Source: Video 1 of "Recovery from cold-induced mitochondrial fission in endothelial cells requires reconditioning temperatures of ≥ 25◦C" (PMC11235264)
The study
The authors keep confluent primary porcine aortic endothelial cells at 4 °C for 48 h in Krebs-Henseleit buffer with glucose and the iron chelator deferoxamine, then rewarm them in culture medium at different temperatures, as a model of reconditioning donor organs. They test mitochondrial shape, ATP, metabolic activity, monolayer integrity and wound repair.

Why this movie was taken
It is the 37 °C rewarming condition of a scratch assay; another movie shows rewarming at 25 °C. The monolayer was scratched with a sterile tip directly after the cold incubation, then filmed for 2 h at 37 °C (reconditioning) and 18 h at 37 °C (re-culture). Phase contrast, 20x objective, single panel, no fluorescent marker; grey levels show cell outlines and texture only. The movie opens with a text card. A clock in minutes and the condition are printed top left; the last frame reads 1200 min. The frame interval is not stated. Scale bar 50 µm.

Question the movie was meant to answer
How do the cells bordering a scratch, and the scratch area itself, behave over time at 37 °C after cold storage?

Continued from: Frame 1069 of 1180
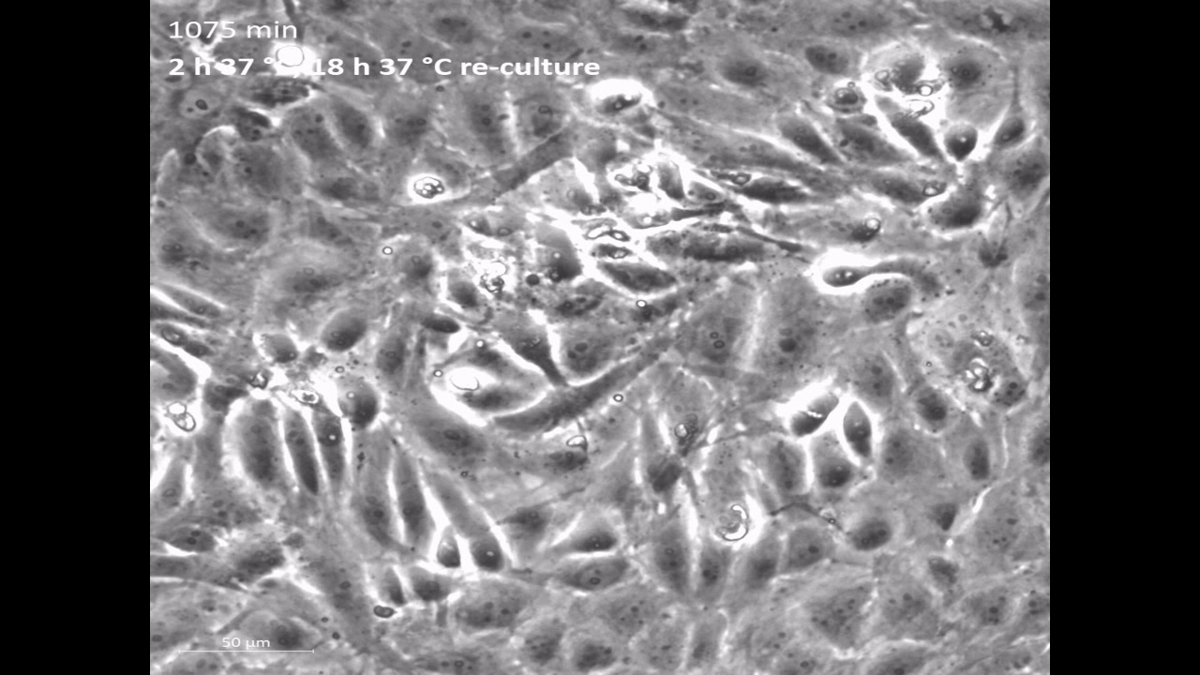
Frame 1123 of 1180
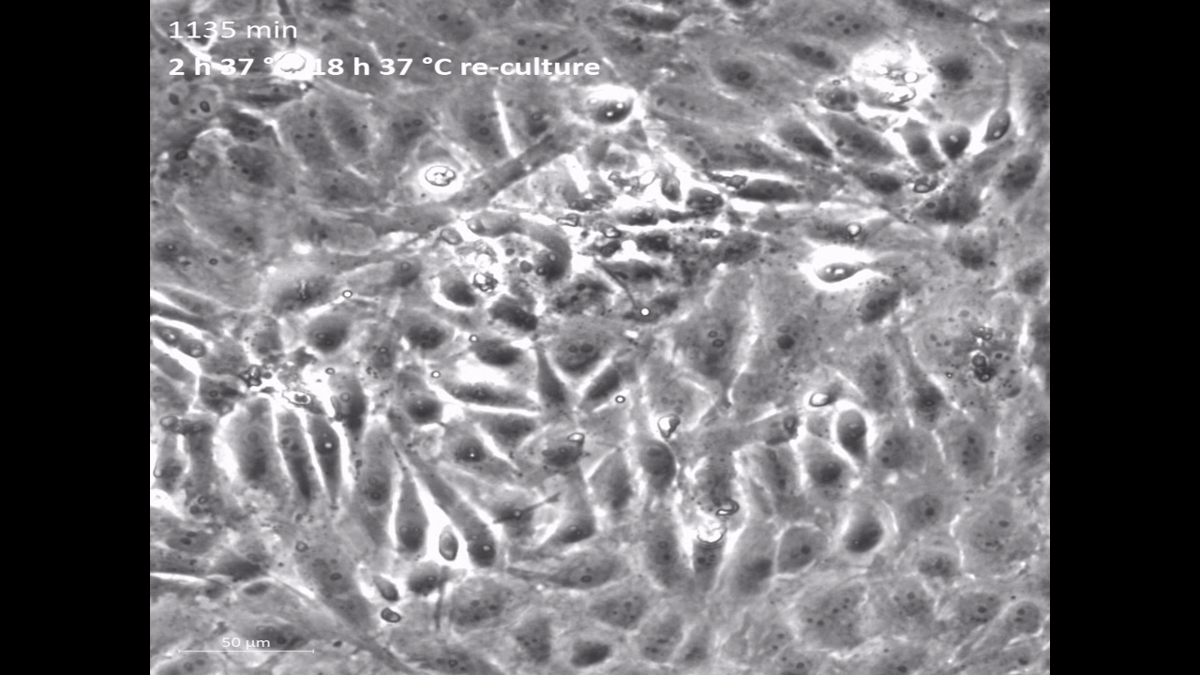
The closed sheet keeps releasing and rebuilding tension in its middle, the curved spindle there probably divides, and a cell in the upper sheet enters mitosis. After stretching until about 1080 min, the spindle pulls its long end back and thickens by 1095 min, with two small pale marks near its centre. By 1110 min two elongated bodies occupy its place, about 30 µm apart, and both persist to 1135 min. I see no chromosome plate, so separation of two overlapping cells remains possible. The tapered process above it straightens into a slender cell, no longer tied to a long spindle. Behind the upper remnants, a broad cell loses its nucleoli by 1125 min, and its chromosomes gather into a thin dark plate at 1135 min without the cell rounding.

Contraction spreads to neighbours: the broad cell below the spindle narrows abruptly after 1115 min, exposing no bare dish.

In the upper sheet, a broad pale cell becomes intensely refractile by 1110 min and then breaks into granules, suggesting death; if it is the one I saw flattening, that recovery was brief. The teardrop loses its curved tail and compacts. A rounded, bright-edged lower-sheet cell vanishes by 1095 min, its fate unclear.

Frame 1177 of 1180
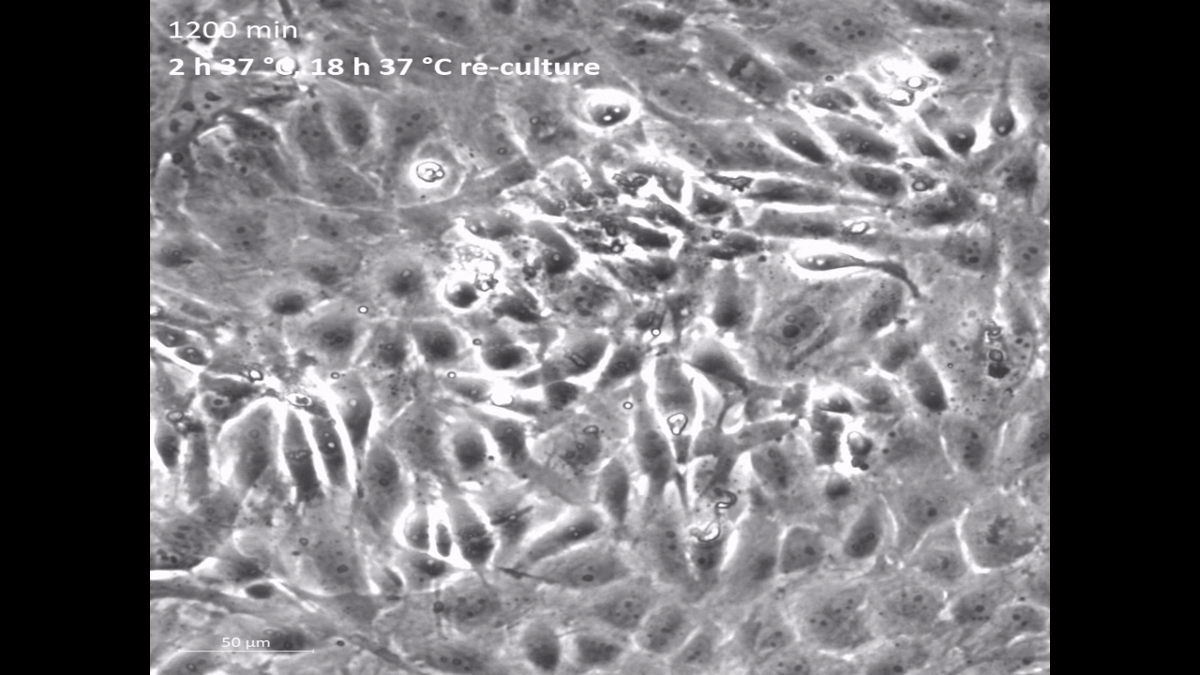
The sparse middle and the upper sheet both gain cells as the closed sheet keeps proliferating. The plated cell behind the upper remnants finishes dividing: by 1160 min two dark bodies lie about 20-25 µm apart with a bright gap between them, and both are flat again by 1200 min. In the middle, the broad cell that is probably the two-nucleoli cell followed earlier also appears to divide. Its paired nucleoli fade by about 1165 min, it thickens and pulls in its edges by 1180 min, then gives way by 1195 min to two dark bodies, roughly 20 µm apart at 1200 min. I see no chromosome plate there, but this sequence fits division better than simple contraction. The retreating cell leaves thin branched processes, probably still anchored to neighbours, while cells below it narrow with bright edges. The broad neighbour stays flat, with parallel streaks that could be stress fibres.

A compact cell in the lower sheet breaks into refractile blebs after 1180 min, which suggests death, though blebbing also accompanied divisions here. A refractile cell near the upper border extends a curved process about 30 µm, so it is probably living.

The original gap does not reopen by 20 h, but the cover remains uneven and contractile, so closure alone does not establish a restored barrier.

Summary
The endothelial sheet repairs itself by border cells crawling, probably through Rac-driven lamellipodia, new adhesions and myosin pull. At first the margins hardly advanced, while injured border cells blebbed. Lamellipodia spread from about 30 min, first from the lower margin and later past the dead cells on the upper one. The bare area fell to about half by 145 min and a fifth by 240 min, with nuclei following. The sheets met at about 270-320 min, and the last patch filled by about 395 min.

Broad, thin cells then held the cover, and cells slowly moved into its sparse middle. Two cells behind the upper border divided at about 305-340 min, as the last tenth of the gap was closing. More divisions followed at about 410-425, 590-625 (two cells), 660-695, 1045-1075 and 1135-1160 min, with further probable ones. Migration and spreading therefore did most of the closing, while proliferation began near its end and continued. Several cells that blebbed briefly were dividing; a smaller number disintegrated. At 1200 min the wound remained covered, but many cells in and beside it were narrow and bright-edged, consistent with contraction. Phase contrast cannot show ATP, mitochondria or junction sealing.

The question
At 37 °C enough border cells survived to begin protruding at about 30 min and close the scratch within roughly 6.5 h. They bypassed dead neighbours, and no bare strip reopened up to 20 h. The scratch area became a thin cover that filled slowly by migration and division, with some cell loss and contraction.

For this field the movie answers the question clearly as to closure (frames 211-487; frame 271 shows the advance), and partly as to recovery: repeated mitoses show that some cells regained the capacity to divide, but frames 619, 901 and 1177 show an uneven sheet. It cannot show whether the barrier was restored or whether cold or rewarming caused the losses. In earlier work on unscratched cells of this type, fewer than 1.5% were injured by this cold storage and rewarming (PMC8802553), so the scratch is a likely cause at the border. Comparison needs the 25 °C movie, unchilled controls and the replicates.

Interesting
1. Cells become more bright-edged over time. The bright-edged fraction of the sheet rises gradually from about 4 h, roughly levels off after 12-13 h and stays high at 1200 min. Rho/myosin tension, crowding, mitotic rounding or weakening adhesion could explain this. I am moderately sure of the shape change, less of the cause, since halos, brightness and focus affect edges. Test with VE-cadherin and phospho-myosin staining, electrical resistance and a ROCK inhibitor.

2. Mitosis starts within about 5 h of rewarming, mostly away from the free edge, and can look like injury: cells turn granular, bleb for 10-20 min and reappear as two. I am confident of the divisions with visible plates or bars, less of the others. Test with a labelled histone and EdU, compare closure with division blocked, and count deaths separately with caspase and membrane-permeability dyes.

3. Intact cells advance past dead cells and later appear to carry debris, so clearance may not be needed for closure. I am fairly sure of the bypass, less of active transport or engulfment. Test with labelled membranes in confocal imaging, and compare closure after washing debris away.

